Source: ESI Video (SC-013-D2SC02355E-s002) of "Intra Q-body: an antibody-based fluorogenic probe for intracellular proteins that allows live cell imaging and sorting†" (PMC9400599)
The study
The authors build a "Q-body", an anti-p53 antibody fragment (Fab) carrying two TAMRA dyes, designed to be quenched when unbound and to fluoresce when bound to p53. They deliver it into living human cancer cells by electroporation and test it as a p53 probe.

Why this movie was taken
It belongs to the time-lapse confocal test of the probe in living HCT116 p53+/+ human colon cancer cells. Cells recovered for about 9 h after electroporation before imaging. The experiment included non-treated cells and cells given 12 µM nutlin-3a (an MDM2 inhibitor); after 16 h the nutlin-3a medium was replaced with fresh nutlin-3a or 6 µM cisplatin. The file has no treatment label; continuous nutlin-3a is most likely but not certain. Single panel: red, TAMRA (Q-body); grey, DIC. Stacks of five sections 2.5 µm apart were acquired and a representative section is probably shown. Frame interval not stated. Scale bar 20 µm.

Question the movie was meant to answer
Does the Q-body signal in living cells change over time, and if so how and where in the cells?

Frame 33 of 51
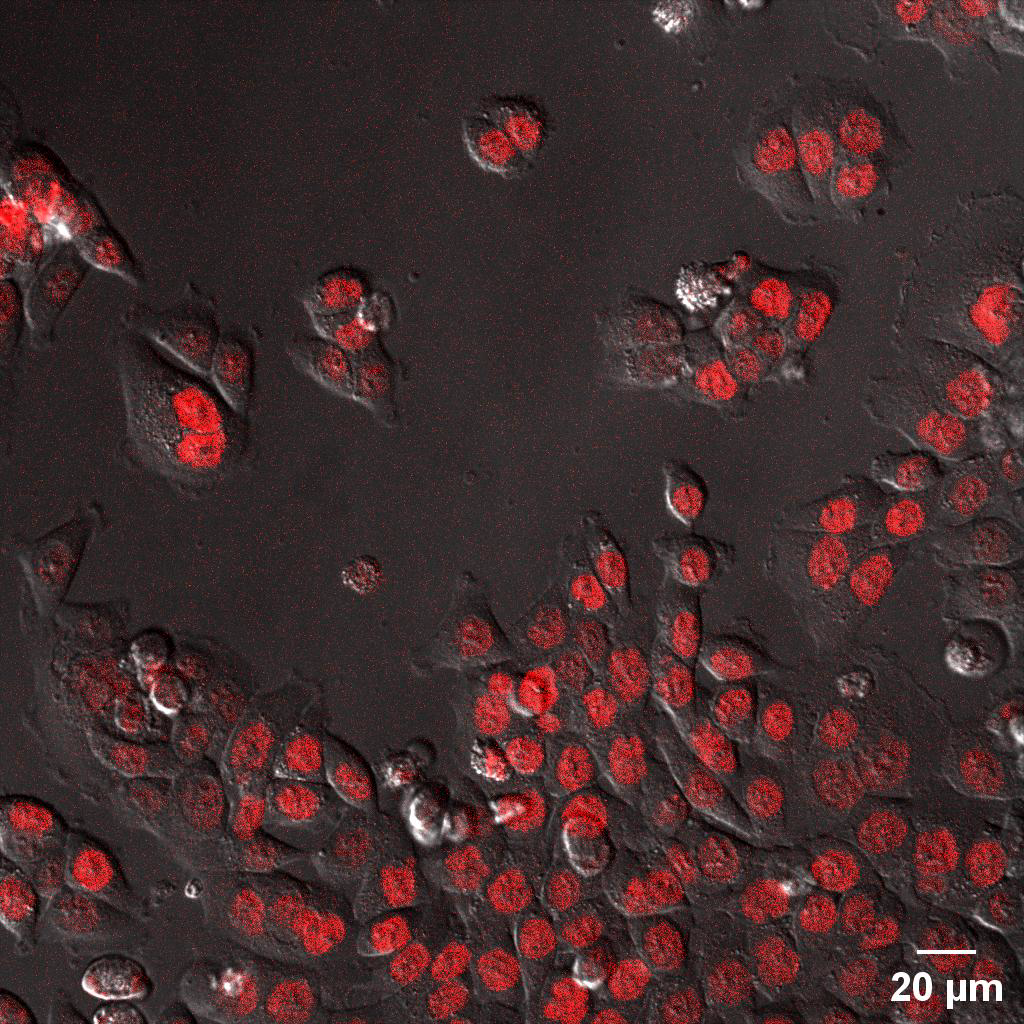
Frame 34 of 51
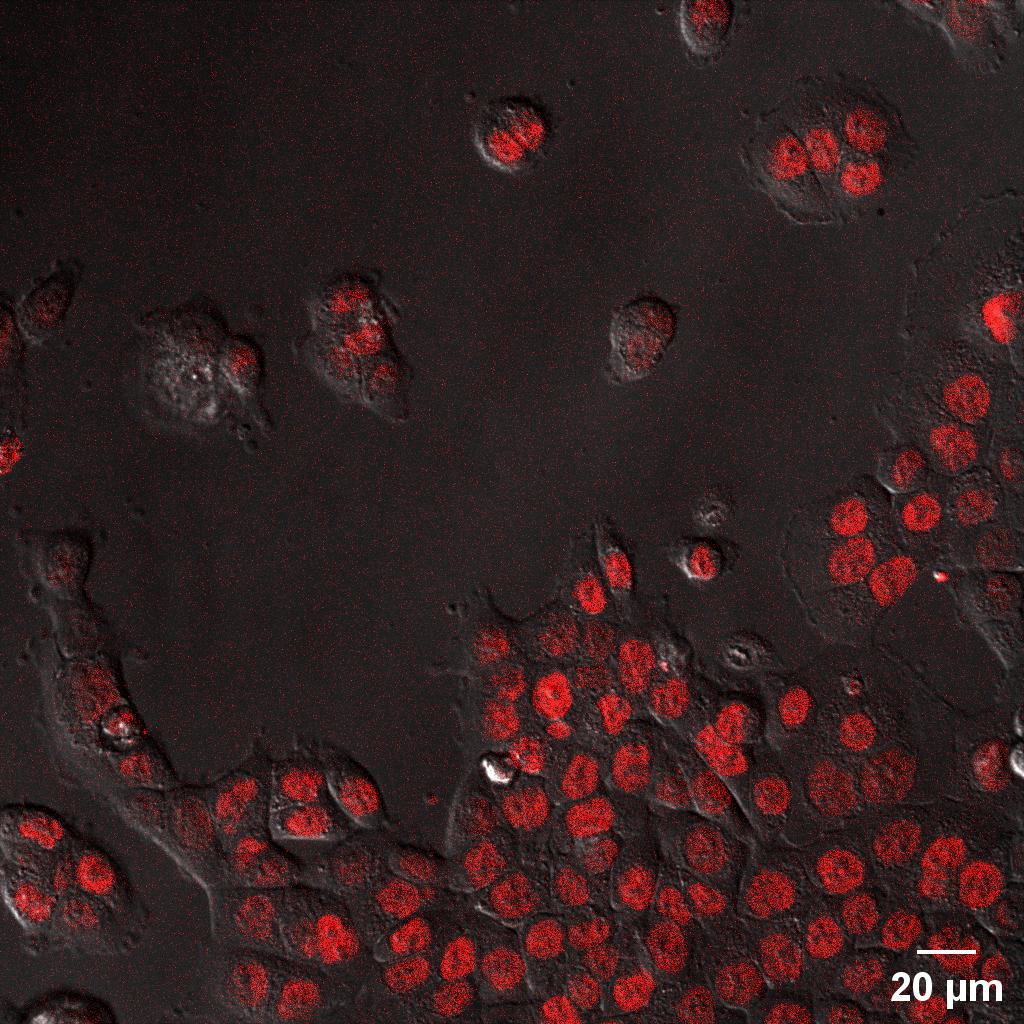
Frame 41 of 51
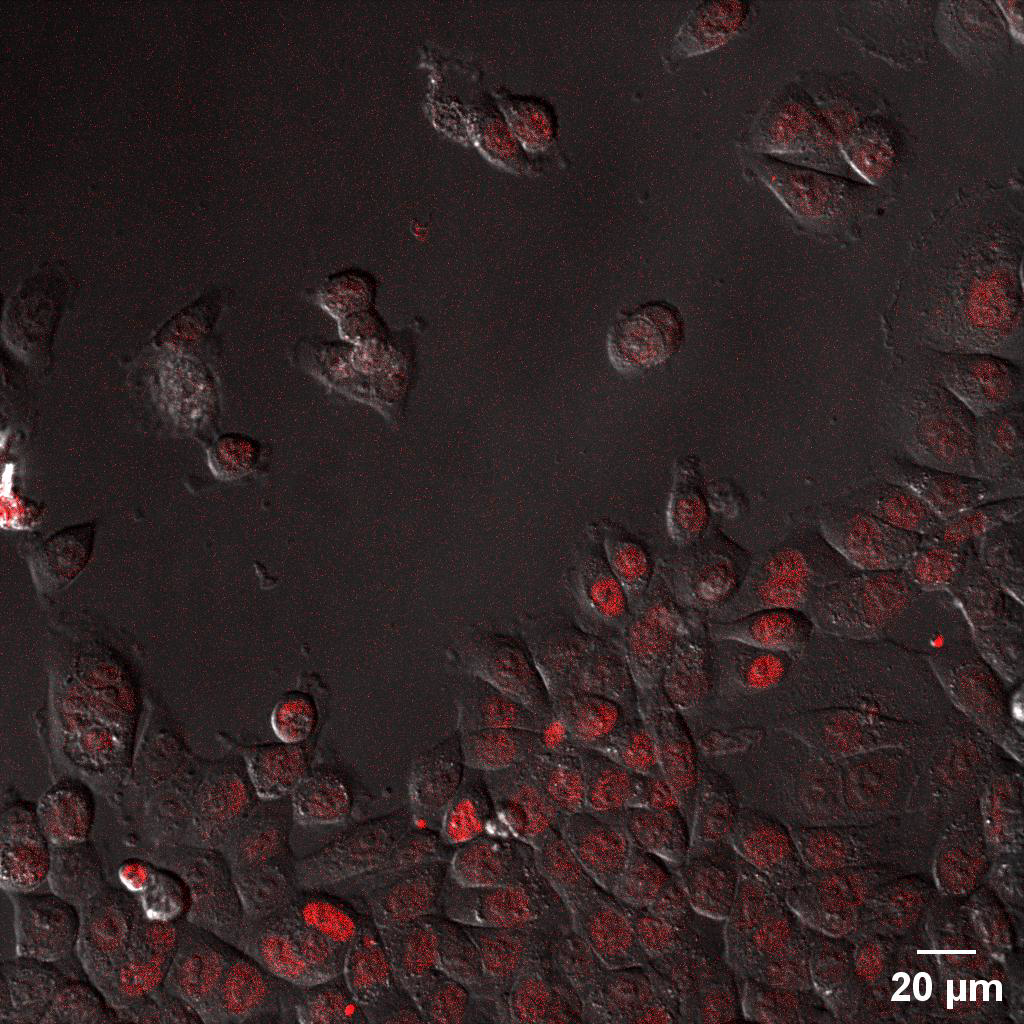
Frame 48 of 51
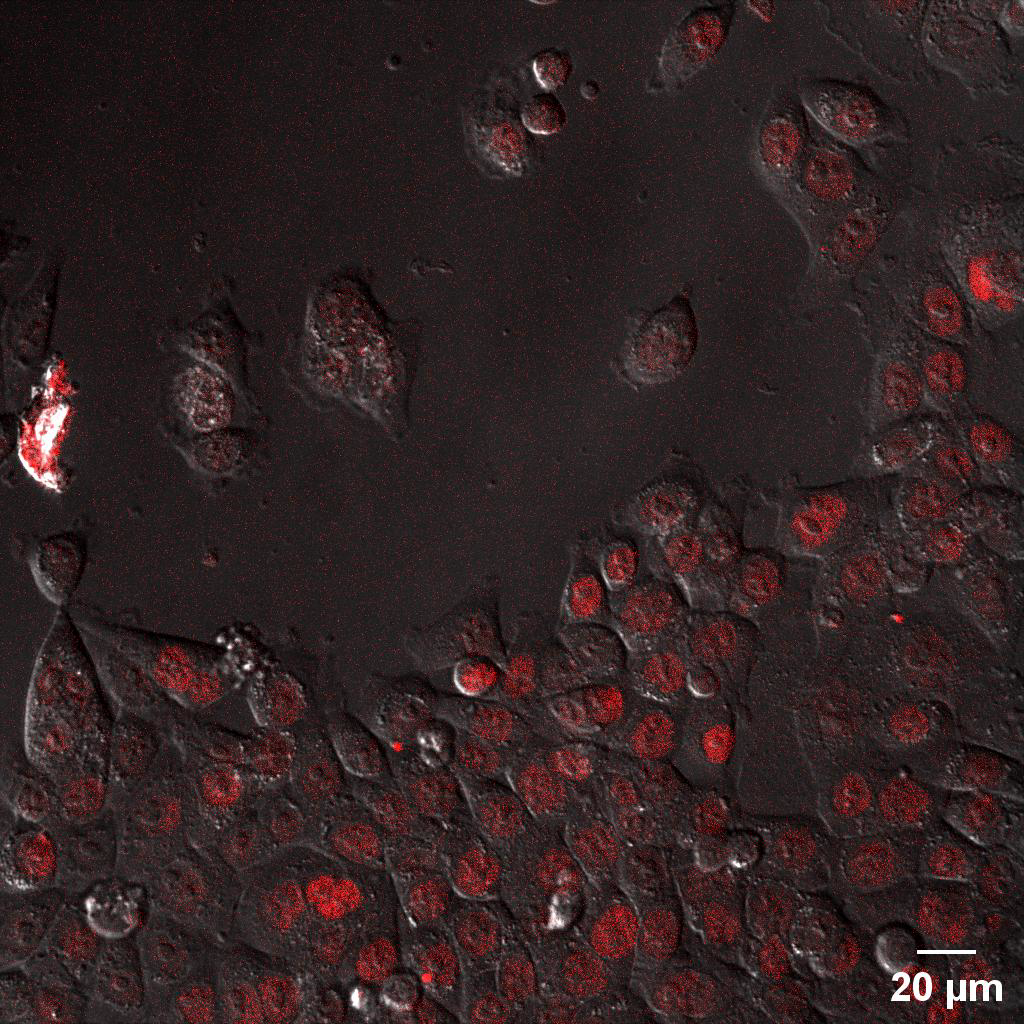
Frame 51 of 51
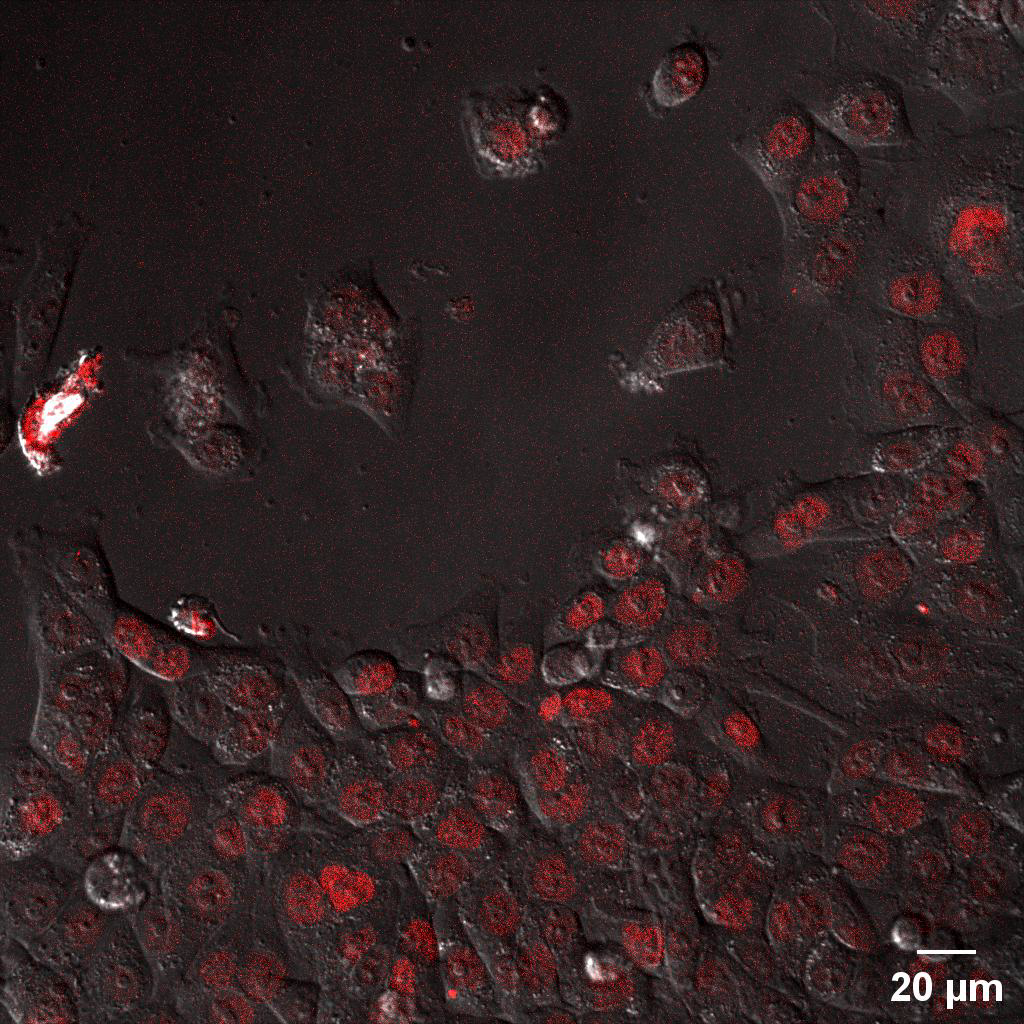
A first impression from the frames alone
A minority of small, compact nuclei keep bright Q-body signal while their neighbours dim. Frames: most nuclei fade over frames 35-39, but a few stay clearly brighter to about frame 51. The same compact nucleus on the sheet's right side can be followed from about frame 36 to the end. The retainers tend to be small, rounded or elongated nuclei; faded neighbours are large and flat. Knowledge: bleaching and uniform p53 loss should dim cells of similar starting brightness by similar fractions. Inference: retainers may be cells that keep p53, cells with tight nonspecific probe retention, or simply thicker nuclei that put more probe in the optical section. The split could separate a biological two-state response from a geometric effect.

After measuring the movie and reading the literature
A few nuclei keep p53 signal after washout
After the p53-stabilising drug was washed out and cisplatin added, the typical tracked nucleus lost about 60% of its p53-probe signal within 3 hours, but 4 of 55 tracked nuclei kept 79-96%, which the averaged curve does not show; whether these four really hold more p53 was not tested.

The decisive tests cannot be run here: no summed z stack, always-on probe, p53, p21 or damage stain, and no washout without cisplatin. What follows establishes uneven dimming; its cause is inferred.

HCT116 cells carrying an anti-p53 probe were held 16 h in nutlin-3a, which blocks p53 destruction. The ESI names this file as the nutlin-to-cisplatin arm, medium exchanged after frame 33, with 30 min frames. The background guess of continuous nutlin is wrong.

Median nuclear signal fell from 73 to 27 within 2 h. Of 92 bright nuclei, 55 could be followed. Their median kept 39% at 2.5-3 h; 4 of 55, checked by eye, kept 79-96%. Control noise measured on nutlin would put almost none of 55 that high. Background red is constant and clipping negligible. The four are slow, not fixed: by frame 51 they hold about 58-82% of their start, while the typical nucleus sits near 34 units. With 37 seeds lost, 4 of 55 is a count for this field, not a population rate.

'Small and compact' is not supported. Area, eccentricity and solidity do not predict retention in 55 nuclei. One comparison went the other way: at frame 40 the bright nuclei measured smaller (p 0.03), some being over-split. The tip pair divides, one keeping 79% and its neighbour 57%. A second result goes against a clean p53 reading: the four started brighter than the other 51 (p<0.005), although across all 55 brightness does not matter. Selection by eye may explain this, but probe load or nonspecific probe could too.

The best outside support is Fig. S12. Fixed cells probed after the same drugs show about 11 high outliers of 104, so uneven probe delivery is not needed. But untreated cells also show 6 of 88, so high-p53 cells need neither cisplatin nor washout. I put real variation in p53 loss at about 60%, with nonspecific probe, changing geometry and probe shielding sharing the rest.

The paper's Fig. 4b shows bright nuclei in this same field at 28 h without comment, and Fig. 4c averages 18 cells. Variable p53 among identical cells is known (PMC3906995), as is rapid bulk loss after nutlin washout (PMC8773640). Ten searches of open papers found no live single-cell version of this exchange, a limited test. What remains new is per-nucleus timing and the lack of a size trend: a new case of a known kind, and a caution about mean curves.

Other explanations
1. Nonspecific or denatured, p53-independent probe: about 15%. For: no always-on channel; the four started brighter; bright specks and debris exist. Against: signal is nuclear and spares nucleolus-like holes; post-fixation staining also gives outliers; p53-null cells stay low, but only 8 cells averaged.
2. Thickness or focus: about 15%. For: one section; DIC changes at the splice; bright nuclei measured smaller at frame 40; the upper-right nucleus overlaps another, dims and re-brightens and is not counted. Against: constant geometry cancels in a within-nucleus ratio; area does not predict retention in 55 tracks; (a) keeps its area (1069 to 1055 px) to frame 51. Changing height cannot be excluded without the stack.
3. Probe shields p53: the DO-1 epitope competes with MDM2, so heavy loading could slow loss. About 10%. For: the four started brighter. Against: no trend over 55 nuclei (rho 0.03); brightness is not loading.
4. Dying cells: unlikely for the four, which stay intact by eye to 51; untested by caspase stain. A rounded bright cell at lower left could be dying.
5. Bleaching, rescaling, clipping: excluded for the split; constant background, flat control before the change, median clipped fraction <=0.001.
6. Link swaps: real in the first tracker; the four were checked by eye.

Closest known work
Nearest: PMC9400599 (source, opened). Same drug sequence; Fig. 4b shows bright nuclei at 28 h in this field and Fig. S12 plots fixed-cell outliers. Left as new: only the per-nucleus timing in the live movie and the absence of a size trend.
PMC3906995 (opened): live single cells with equal damage vary in p53, some pulsing on after repair; irradiation/NCS, reporter line, no washout.
PMC8773640 (opened): nutlin washout, p53 ubiquitinated in minutes and falling by about 30 min; bulk assays, other cell lines.
PMC3218058 (opened): model with a high-p53 minority in unstressed cells, close to the untreated outliers in Fig. S12.
PMC4224386 (opened): HCT116 after nutlin removal; tetraploid clones carry about 2x p53; bulk blots.
PMC10673849 (opened, introductory passages only): p53/p21 dynamics and damage heterogeneity.
PMC4263360 (abstract only): stochastic model of intercell variability under nutlin.

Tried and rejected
Size, eccentricity and solidity as predictors (none over 55 tracks; a smaller area at frame 40 goes the other way but includes over-split nuclei). Starting brightness: none over 55 (rho 0.03), yet the four checked started brighter (p<0.005), and the first tracker gave rho -0.40 by frame 51 (n=44; it swapped cells). Clipping, rescaling. Tip pair as one unit (they differ). Upper-right nucleus as a delayed switcher (overlap). DNA damage or abnormal shape as cause (dim cells not scored blind; solidity gives no support). Tracking loss: 37 of 92 seeds lost, starting brightness not different (77 vs 84, p 0.41), but bias is not excluded.

